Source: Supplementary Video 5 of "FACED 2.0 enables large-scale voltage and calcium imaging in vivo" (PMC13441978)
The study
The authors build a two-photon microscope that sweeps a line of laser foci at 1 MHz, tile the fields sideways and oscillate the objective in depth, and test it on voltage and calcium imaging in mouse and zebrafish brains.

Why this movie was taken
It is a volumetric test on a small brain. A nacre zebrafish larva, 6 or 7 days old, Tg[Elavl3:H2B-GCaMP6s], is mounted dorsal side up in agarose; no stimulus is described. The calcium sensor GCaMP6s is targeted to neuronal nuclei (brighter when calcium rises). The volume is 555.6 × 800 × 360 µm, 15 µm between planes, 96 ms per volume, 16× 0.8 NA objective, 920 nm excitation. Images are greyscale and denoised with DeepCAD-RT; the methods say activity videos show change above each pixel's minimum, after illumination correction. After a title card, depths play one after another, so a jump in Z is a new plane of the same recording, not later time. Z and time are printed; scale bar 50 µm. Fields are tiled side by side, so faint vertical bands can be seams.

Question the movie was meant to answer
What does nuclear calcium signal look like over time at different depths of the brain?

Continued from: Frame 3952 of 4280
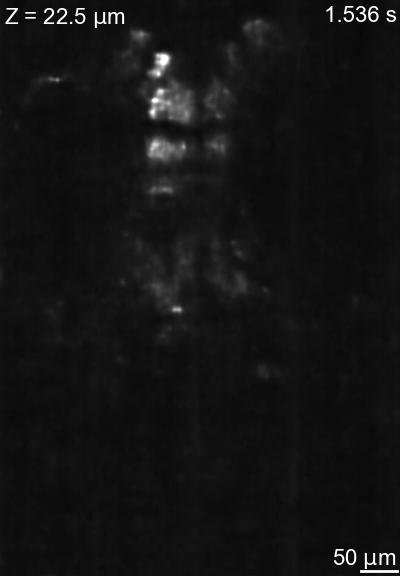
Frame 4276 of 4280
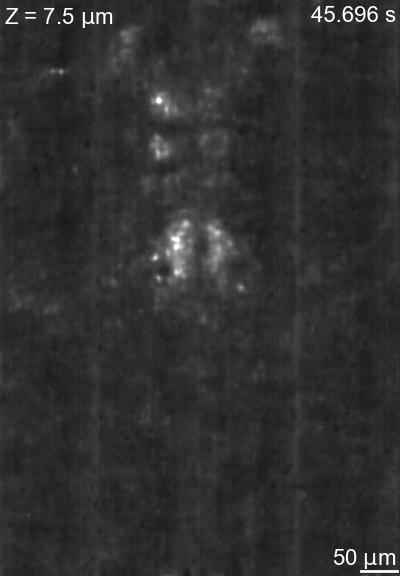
Neurons in the paired hypothalamic masses probably become more active late in the recording. At 7.5 µm one nucleus stands out in one mass at 31.9 s, both masses start rising after about 41 s, and many distinct nuclei are bright on both sides by 45.7 s, when each mass is almost half again as bright as at 41 s. A weaker rise at 47.6 s, 15 µm above, agrees, and the timing resembles the late surge in the tectum. Caution is needed, because bulb and preoptic tissue at 7.5 µm also brighten by a quarter to a third in those seconds, so a change affecting the whole plane contributes.

Forebrain neurons include both shared and local schedules. At 22.5 µm a bright front patch on one side, perhaps anterior bulb, peaks at 4 s, falls to a fifth by 18 s and partly returns at 35 to 38 s, the same two episodes as hindbrain and the clusters behind the eyes. The stronger bulb and preoptic bands persist. At 7.5 µm one bulb nucleus remains visible throughout, while a medial neighbour lit to 16 s is dark by 32 s.

One correction: because that front patch is one-sided, the paired lateral patches, present at both depths, are better candidates for olfactory epithelium.

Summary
The larva's neurons report activity through calcium that enters during firing and reaches H2B-GCaMP6s in the nucleus. The signal outlasts spikes by seconds, so it favours bursts and sustained firing. All depths share one roughly 48 s recording, so the movie descends repeatedly through the same period: hindbrain and tectum, then telencephalon and probable thalamus between the eyes, then probable olfactory bulb, preoptic area and hypothalamus.

Three shared episodes stand out. The first peaks at 2 to 5 s and is mostly over by 12 s; the second peaks at 35 to 38 s. Both recruit hindbrain and probable cerebellum on both sides, some tectal neurons, one probable thalamic and preoptic column, and mirrored clusters behind the eyes. Between them, the rear of one tectal half is most active. The third, near 47 s, recruits both tectal halves, ventral midbrain, parts of the thalamic columns and probably hypothalamus, while hindbrain and the clusters behind the eyes stay low. Small telencephalic and bulb groups keep their own timing, and several forebrain nuclei stay bright. Head roll explains some left-right differences.

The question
The movie answers this partly. At most depths, nuclear calcium appears as bright points and clusters on dimmer tissue, some steady and others changing over several seconds. Dorsally, it outlines periventricular tectum around dark neuropil (frame 1612); deeper, it marks paired columns (2611), sparse forebrain neurons (3277, 3448) and hypothalamic masses (4276). Changes within one depth, such as those leading to frames 1945, 2611 and 2777, show dynamics best, and the shared clock lets depths be compared. Opening frames such as 2449 are blurred and show mainly anatomy. Tissue shifts sideways by roughly 1 µm in most planes during the second episode, less than a nucleus, so movement explains little of it. Exact onset, firing rate and single-neuron assignment remain limited by slow nuclear signal, crowding, axial blur, denoising and possible depth shifts.

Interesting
1. The same hindbrain, thalamic and behind-eye populations are active at 2 to 5 s and again at 35 to 38 s; in the hindbrain, about twice as many nuclei join both as chance predicts. Attempted swimming with sensory feedback could explain it; a response to scanning onset could explain only the first. Confidence is high for the recurrence and low for the cause. Tail recording, longer sessions and a delay before imaging would test it.

2. Tectum, ventral midbrain and probably hypothalamus brighten near 46 to 48 s at depths up to 210 µm apart, without the hindbrain. This could be a separate change of state. Confidence is moderate for tectum and midbrain, lower for hypothalamus, where the whole plane brightens somewhat. The recording ends before the event finishes, so longer sessions are needed.

3. At 157.5 and 142.5 µm, one probable thalamic column peaks at 35 to 40 s and its partner rises near 47 s. Rather than a wave crossing the midline, each column may join a different shared episode. Confidence is high that the order occurs here and low that it is reproducible. Repeated recordings and atlas registration would help.

4. Some bulb and preoptic nuclei stay bright for most of the recording. They could be tonically active, or have high sensor expression or resting calcium. Confidence is high for persistence and low for tonic firing. A calcium-insensitive nuclear reference and silencing would separate these.

